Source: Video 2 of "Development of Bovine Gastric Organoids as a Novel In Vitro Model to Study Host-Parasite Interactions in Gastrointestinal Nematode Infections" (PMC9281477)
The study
The authors grow organoids (hollow balls of a single epithelial layer around a central lumen) from the abomasum, the gastric stomach, of uninfected calves, embed them in Matrigel, and add live larvae of the cattle stomach parasite Ostertagia ostertagi.

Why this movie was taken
It is part of the organoid-larva co-culture work. Third-stage larvae whose outer sheath was removed in vitro (exL3) were added to the medium; wells were checked hourly and selected organoids were then filmed overnight. The caption describes a larva inside an organoid. Single panel, transmitted-light microscopy at 37°C and 5% CO2; no fluorescence is shown. The methods give one image per 10 min. The printed clock runs from 0.00 to 18.70 h, whereas the caption says 530 min; the reason is unclear, and 0 h need not be the time larvae were added. Scale bar 100 µm.

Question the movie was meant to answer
How do the larva and the organoid behave over time, and where is the larva relative to the organoid lumen and for how long?

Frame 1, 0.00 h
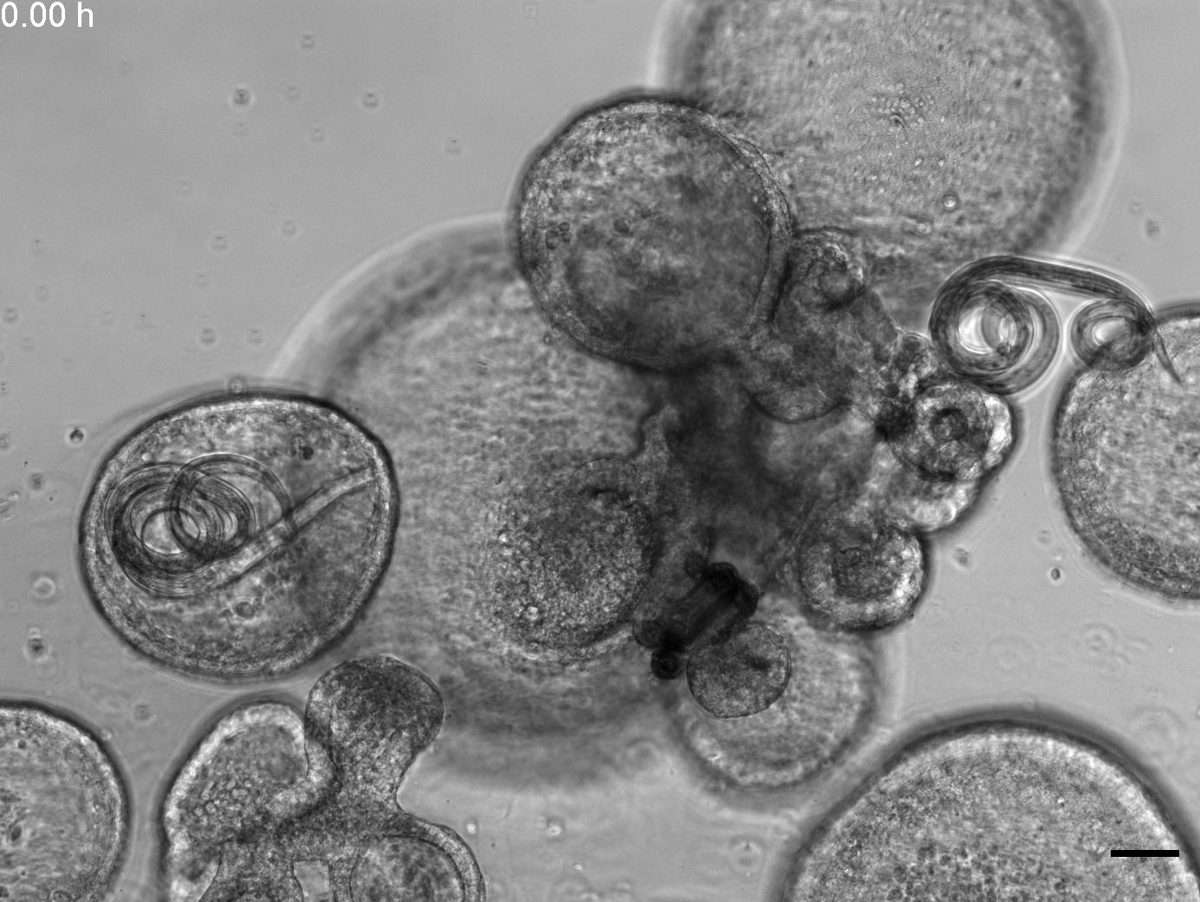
These organoids are gastric epithelium rebuilt in a dish: abomasal stem and progenitor cells divide and differentiate into a single cell layer sealed around a fluid-filled lumen. In Matrigel, such epithelia usually face their basal side outward and secrete inward, so fluid pressure keeps them round. Here most are taut cysts with smooth rims, many several hundred micrometres across. Others are lobed or crowded into a dense central cluster, where small thick-walled buds suggest less expanded, possibly fusing organoids.

In the calf, *Ostertagia* exL3 enter gastric glands from the stomach lumen. Larvae added to the medium instead meet the basal surface first, so reaching the lumen means crossing matrix and epithelium. The experiment asks whether they get in, how long they stay, and whether the wall survives.

At clock zero, one larva already lies within the outline of the cyst at the left, its body looped into overlapping coils with a straighter stretch reaching the opposite wall. That wall is rounded and continuous, with no visible breach, so the larva is probably in the lumen, though one focal plane cannot exclude its lying above or below. A second larva is coiled mostly outside, between the cluster and a neighbouring cyst. Entry itself was not filmed, and one frame cannot show movement.

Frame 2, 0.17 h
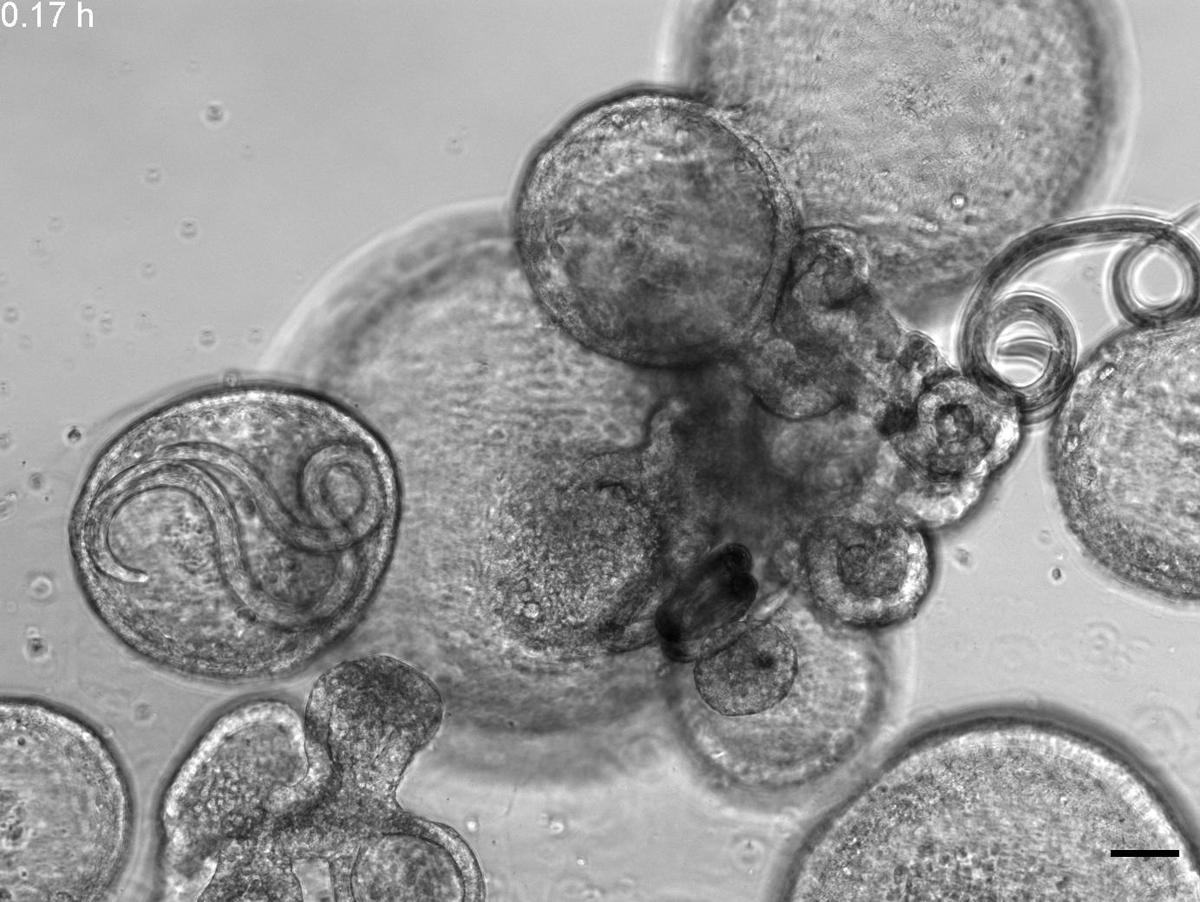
Both larvae are alive and actively moving. Nematodes bend by contracting longitudinal muscle on one side of the body while the other relaxes, working against a pressurised body cavity and elastic cuticle. In ten minutes the larva in the left-hand cyst has unwound its stacked coils into long sweeping bends, with a single loop now at the opposite side. Its body is longer than the cyst is wide, yet every bend stays within the outline and the outermost ones follow the inner wall. That confinement strengthens the case that it is in the lumen. The epithelium remains smooth and closed around it, so this movement has not visibly breached or collapsed the wall.

The outside larva has recoiled and spread away from the cluster, still wedged between it and the neighbouring cyst. The dark bundle at the cluster's lower edge also changed shape, with slender pale projections beside it, so it is probably a third, tightly coiled larva. Frames ten minutes apart cannot give speed or stroke pattern.

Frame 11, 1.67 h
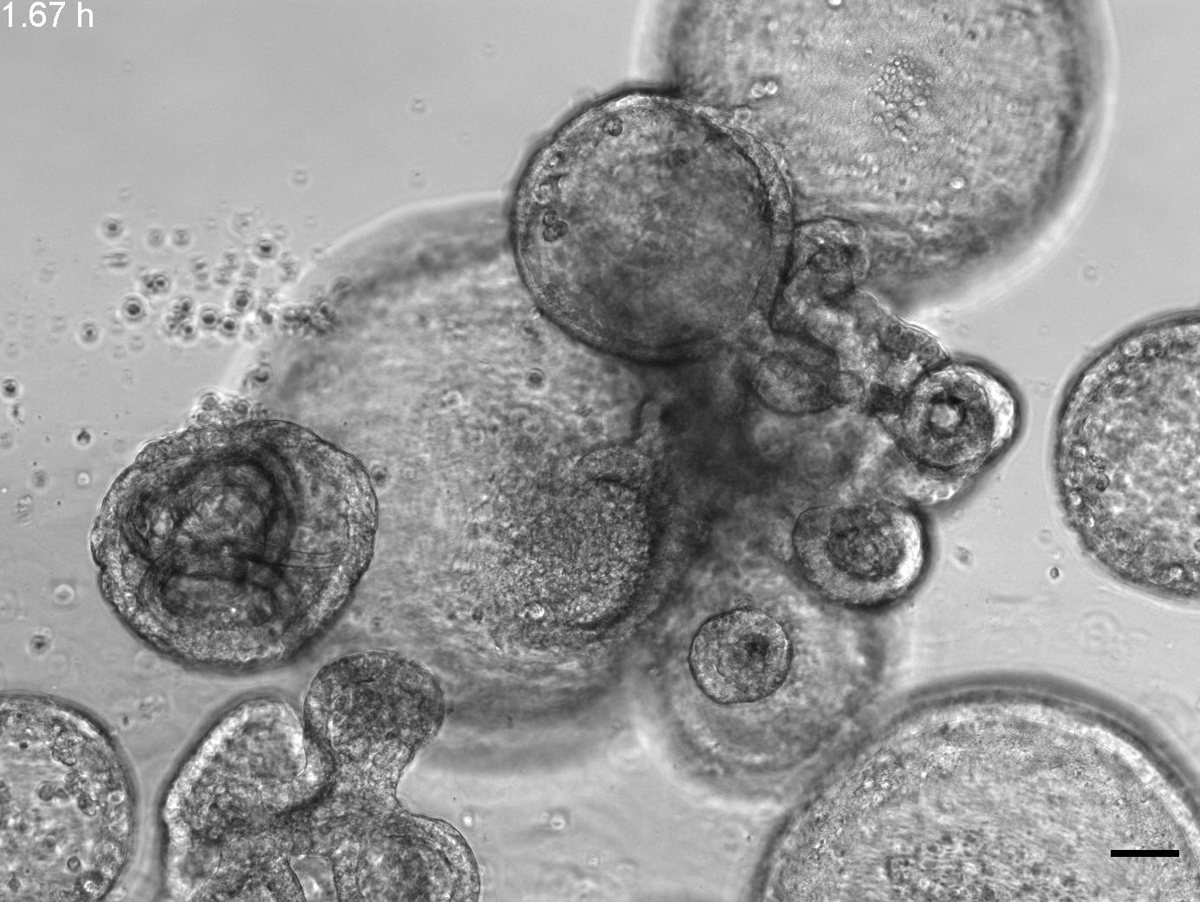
The left-hand cyst bursts after a steady swelling, with its larva still inside. From 0.17 to 1.50 h its thin epithelium stretched as luminal volume rose by about a third, while the larva kept looping and pushing its ends against the wall. At 1.50 h one continuous body can be followed almost end to end, so this is probably a single worm. By 1.67 h the cyst has lost about half its volume, assuming it is near-spherical, and its wall is thicker and scalloped, as stretched cells recoil once fluid escapes. A plume of rounded particles, probably shed cells and luminal debris, fans out from the upper rim, so the epithelium most likely opened there. Overinflation, pushing from inside, or an outside larva forcing its way in could each explain this; the opening is not resolved.

The dark bundle was indeed a larva, moving over the cluster with the other outside worm. At 1.50 h a long body still crosses the upper cyst; by 1.67 h neither outside larva is visible.

Two neighbours had already vented: the central cyst between 0.84 and 1.00 h, and the upper one between 1.00 and 1.17 h, when its rim drew in by about 100 µm. Neither changes much in the ten minutes when the left-hand cyst collapses, so that collapse is local.

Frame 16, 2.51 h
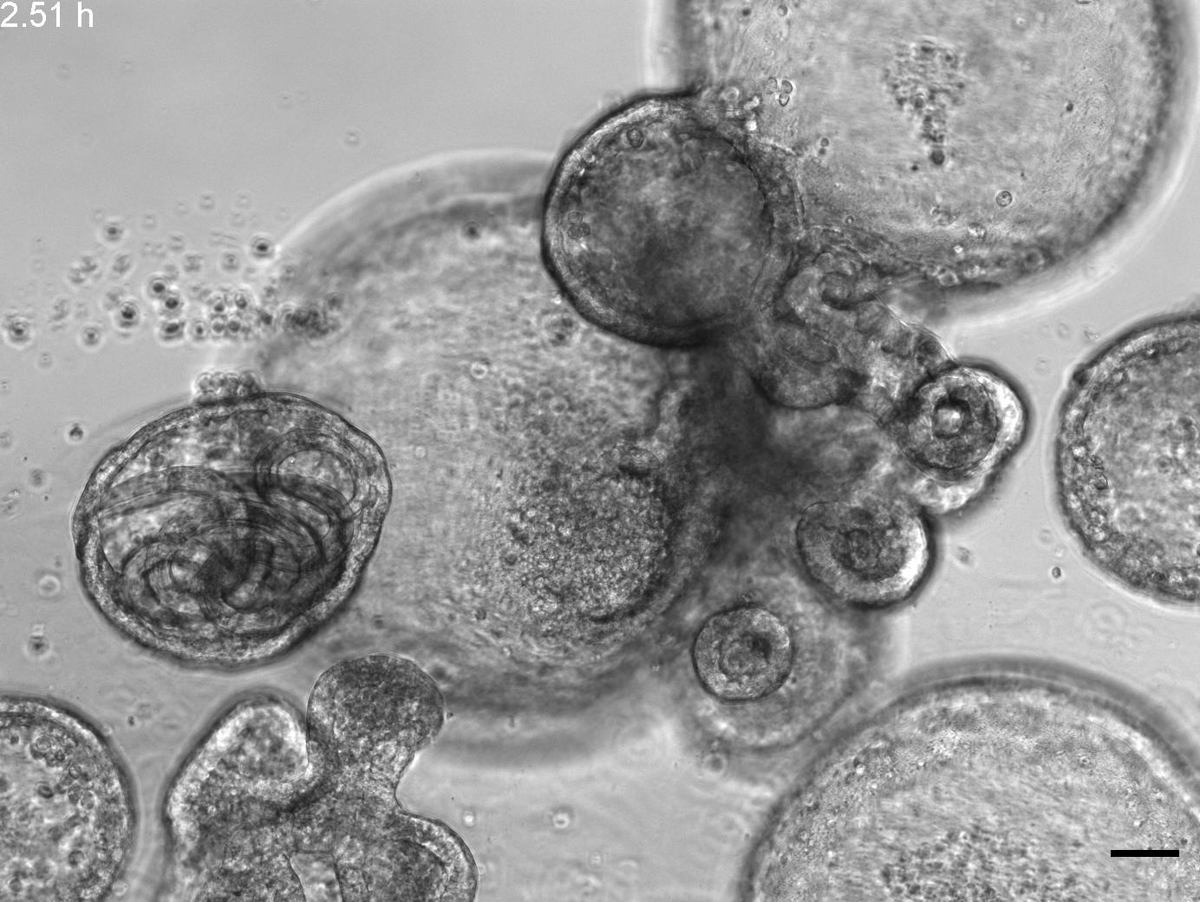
The collapsed left-hand cyst is being remodelled from inside, but its epithelium still holds the worms. At 2.00 h they drew together into a stiff, thick bundle and the cyst became angular around it; by 2.17 h they had spread into loops and the wall was rounded again. Such quick recovery fits a pliable, elastic sheet with intact cell junctions over most of its area. By 2.51 h it has regained roughly a fifth in volume and its scallops have smoothed. The particle plume has not grown, so expulsion was brief. The opening has perhaps closed enough for secreted fluid to refill the lumen, though outward pushing by worms could produce the same shape.

The interior is now filled by more, and darker, overlapping loops than before the burst, although debris was lost. One body could be followed before, and both outside larvae vanished by the time of the burst, so at least one probably entered then, unseen. Larvae of a related sheep nematode burrow straight through abomasal organoid epithelium into the lumen [PMC8456012]. Entry could therefore have caused the rupture, but wall thickening also darkens the view.

The upper cyst refills strongly, its far rim moving out by about 100 µm, and the central one swells. Their dark neighbour shrinks and thickens its wall, with rounded cells gathering beside it, so it has probably leaked too.

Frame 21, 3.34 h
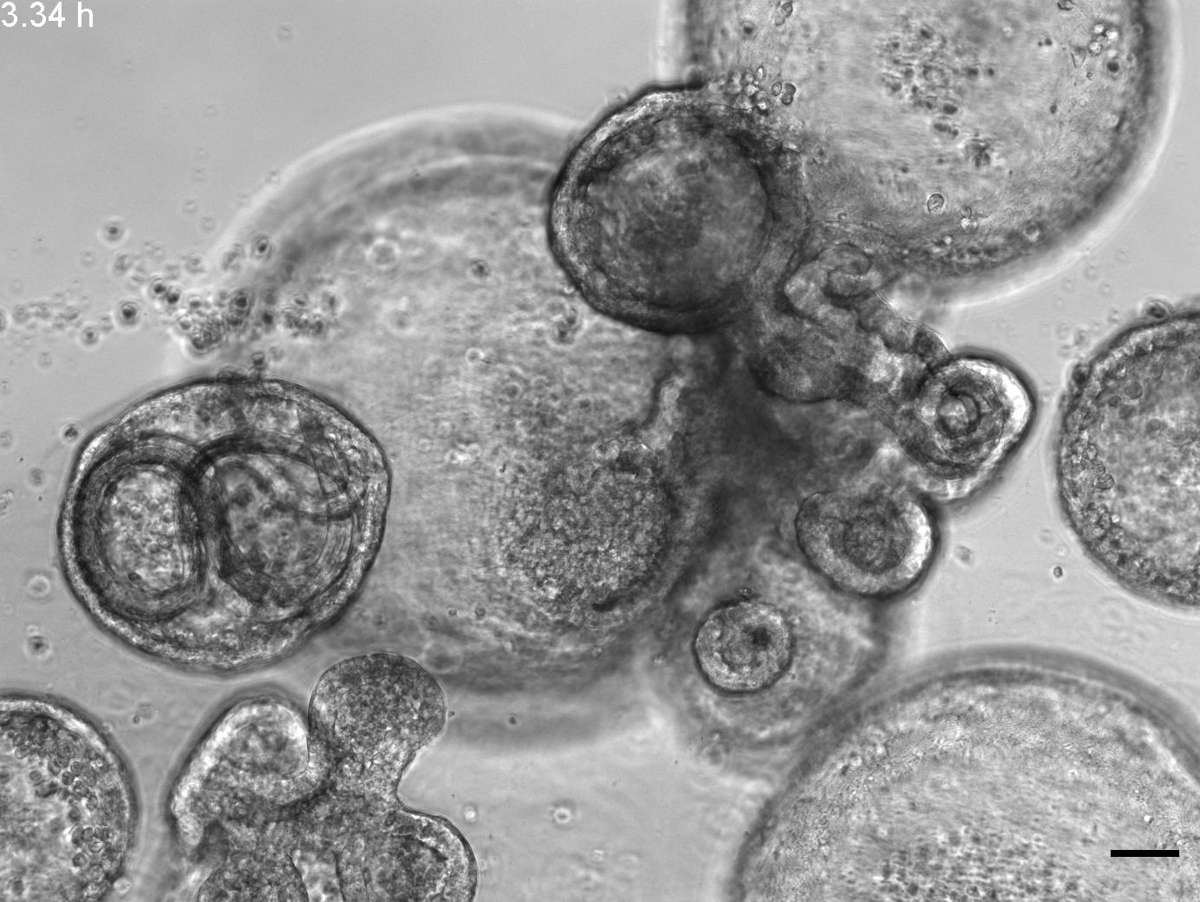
The damaged left-hand cyst is recovering even though the worms in it stay vigorous. The epithelium has become rounder and smoother, and its volume rises through every worm posture by a little over 20%, back to about its size at the start of the recording. A sustained gain fits a largely resealed sheet pumping ions and water inward better than momentary pushing, though the seal itself is not visible. The plug of rounded cells at the upper rim came away between 3.01 and 3.17 h, and a clump joined the plume. It was probably loosened or briefly expelled from the old rupture site, without a second collapse.

Inside, the worms went from stacked coils to a tight spiral, then to two adjoining rings of parallel body lengths. Every loop stays within the inner wall, among floating granular cells, supporting a luminal position; the stacked lengths again favour more than one larva.

The large central cyst keeps swelling, so neighbouring epithelium is still secreting. The upper cyst instead vents between 2.51 and 2.67 h, its far rim drawing in by about 70 µm, and then refills.

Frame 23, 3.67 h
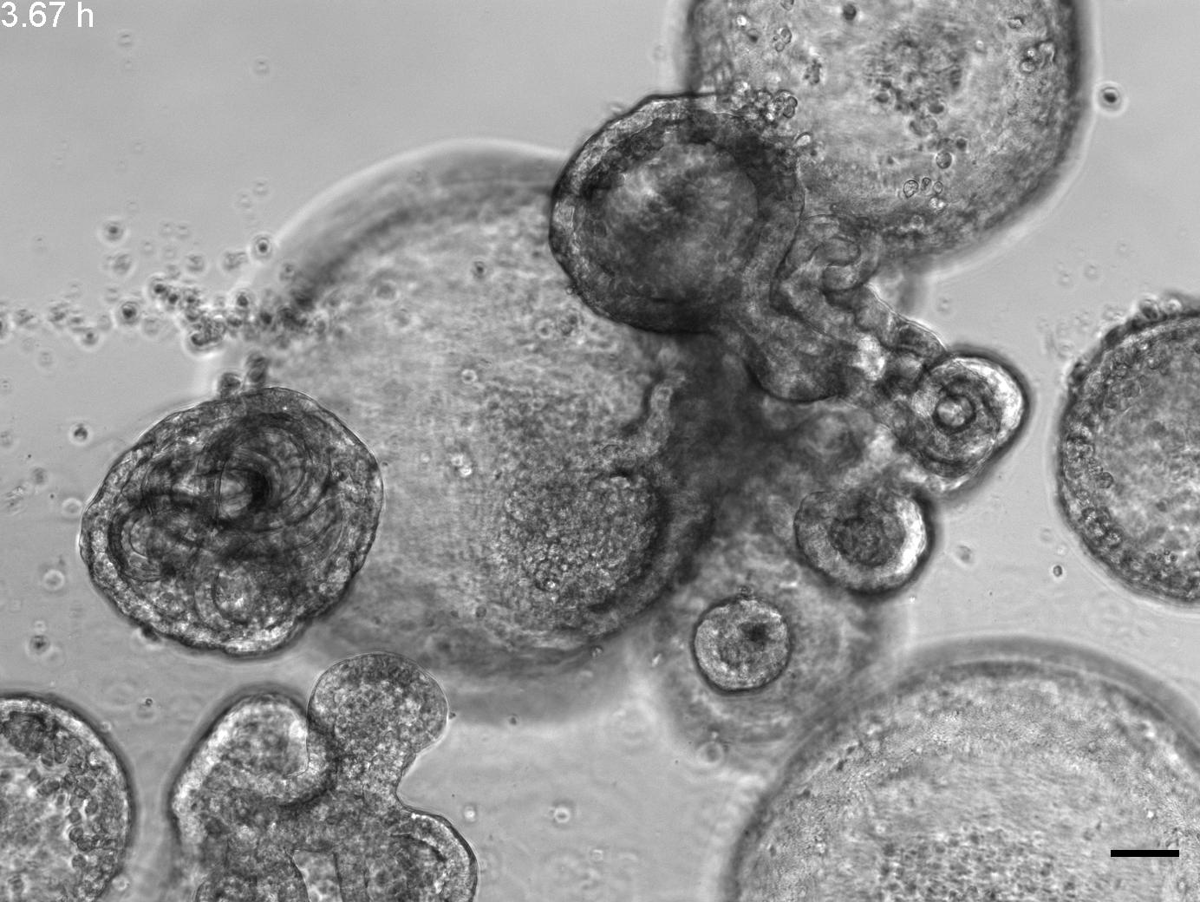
The repaired left-hand cyst has leaked again. By 3.51 h it had lost over a quarter of its volume, most of what it had regained since the burst, and it has stayed small since. Its wall is thicker and again scalloped, as expected when stretched epithelium recoils. Rounded cells now stand out from the upper rim at the old rupture site, so that seal probably gave way, though no gap is visible.

Two neighbours also deflated: the large central cyst by 3.51 h, and the upper one mainly afterward. Neither shows a clear worm inside, and the lower right cyst kept its size. Hollow *Hydra* spheroids inflate until stretch ruptures the tissue and it deflates [PMC8664257]; an epithelial version of that cycle may be happening here, so worm pushing need not be the only cause. But these neighbours share the larvae's medium and are not worm-free controls. In the study's films of unexposed organoids growth is slow and no such sudden losses appear, whereas live larvae or their secreted products make organoids swell. Larval products may therefore drive the filling that ends in venting.

The worms went from parallel lengths spanning the lumen to overlapping spirals, still active and still within the wall, so leakage has not let them out.

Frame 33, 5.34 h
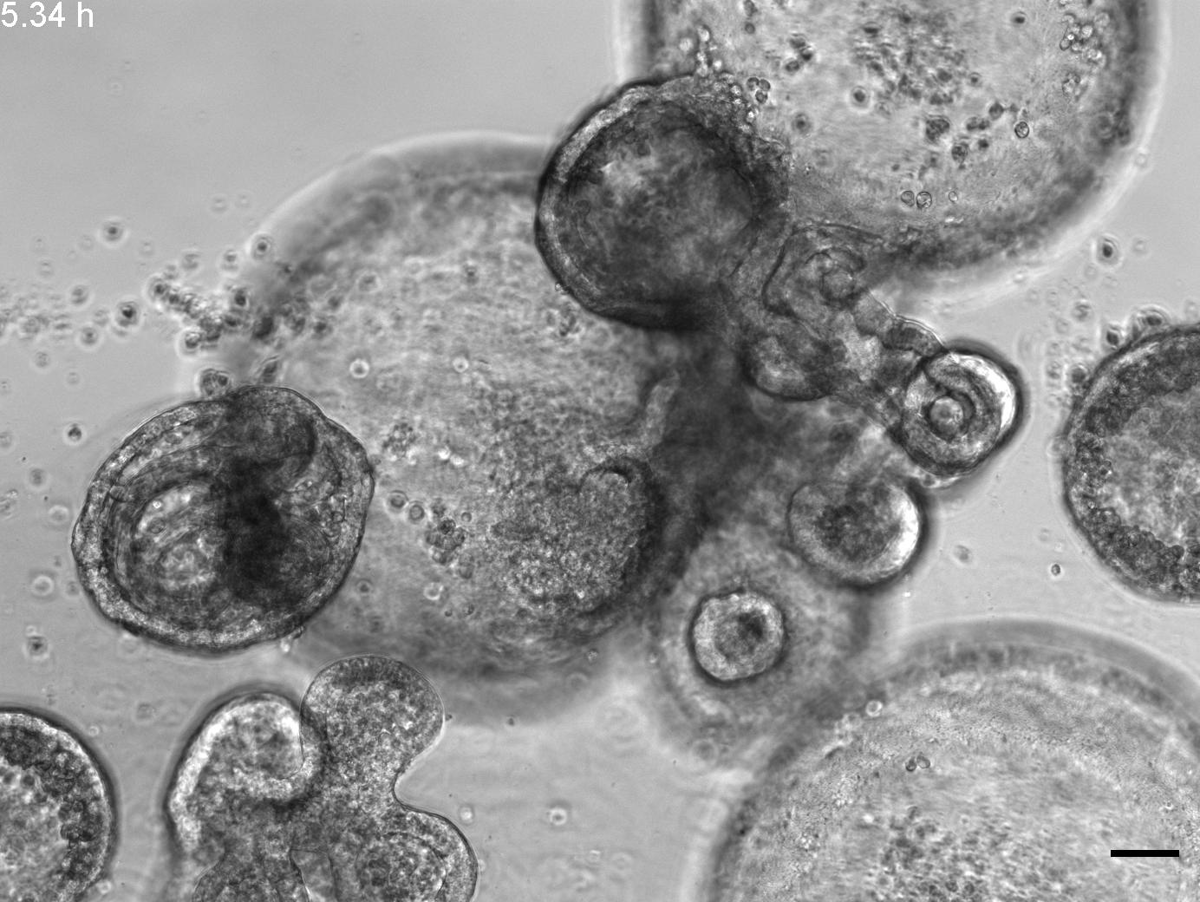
The left-hand cyst is still pumping fluid in and losing it again, and the worms remain inside and active. From 3.67 to 4.84 h its epithelium rounded up and its scallops smoothed, with a volume gain of nearly 20%. By 5.01 h it was shrinking, and it is now near its starting size. A new clump of rounded cells appeared at 5.01 h beside the flank facing the large central cyst, away from the old rupture site. The leak may therefore have opened at a new place, although the clump could lie in or over the central cyst, and no gap is visible.

The upper cyst has swollen strongly, so its deflation was reversible. The central one fills more slowly and loses a little fluid again between 4.51 and 4.68 h, its rim drawing in by about 25 µm, before refilling. The two vent at different times, which supports a swell-and-vent cycle set within each organoid, without excluding a worm contribution here.

The worms kept changing between coils and long S-bends, and now overlap in a dense band across the lumen. The wall still contains every loop, so neither leaks nor pushing have released them.

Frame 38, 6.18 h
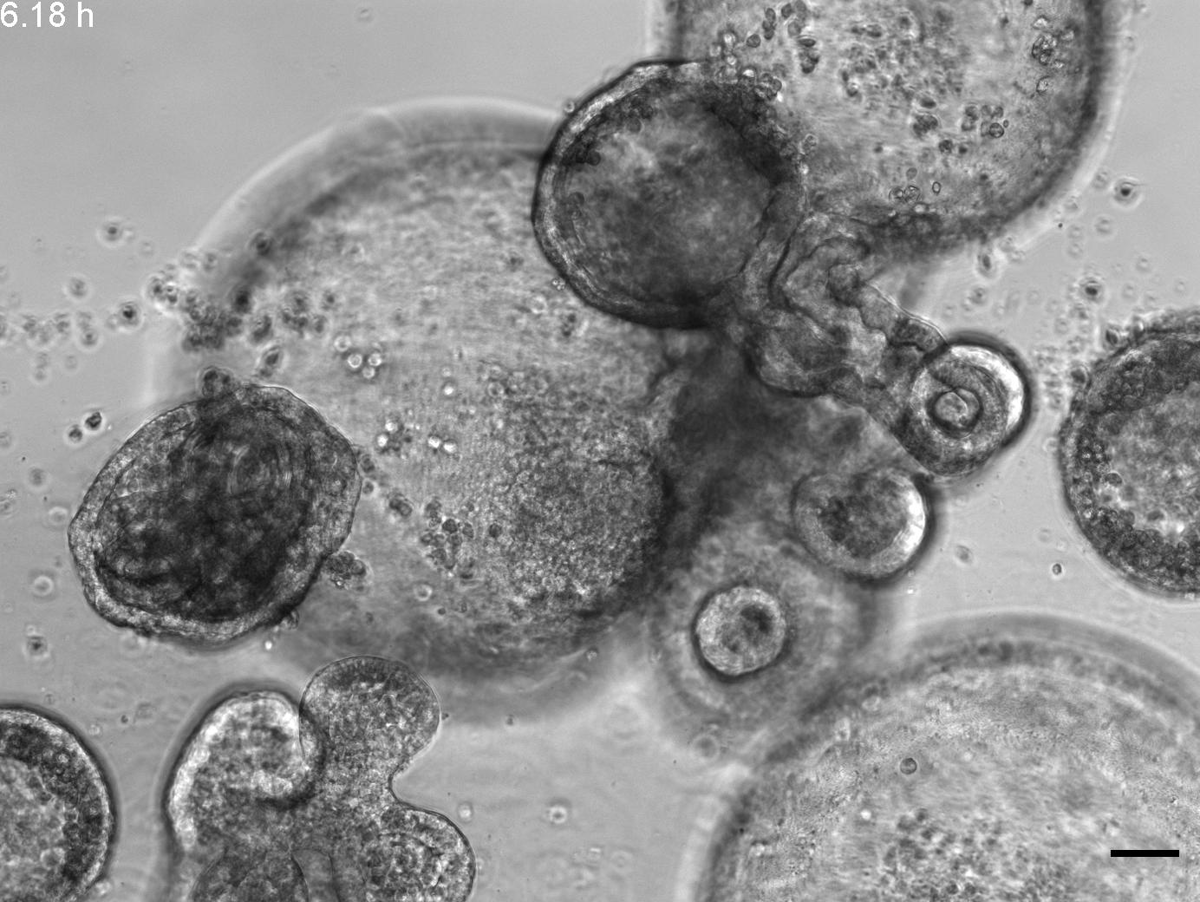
The organoids are swelling and venting independently, and the left-hand cyst has probably leaked again with its worms still inside. Its epithelium rounded into a smooth oval by 5.85 h, then by 6.01 h became angular and lost roughly a sixth of its volume, with a thicker wall, as a clump of rounded cells appeared directly against its lower flank, facing the central cyst. This coincidence supports cell extrusion or a small leak away from the old rupture site better than the earlier, more distant clump did, though no opening is resolved.

The upper cyst's far rim drew in by about 70 µm between 5.51 and 5.68 h and regained about half of that by 6.18 h, while the central cyst kept growing. Fast loss against slow gain fits steady secretion with sudden venting. The opposite timing argues against a simultaneous jolt to all the organoids, but not against a shared stimulus to secrete.

The worms moved from paired coils to one broad loop, then to a dense tangle of parallel lengths. They remain active and enclosed. Their bracing may have helped shape the angular wall, but the upper cyst vented without a visible worm.

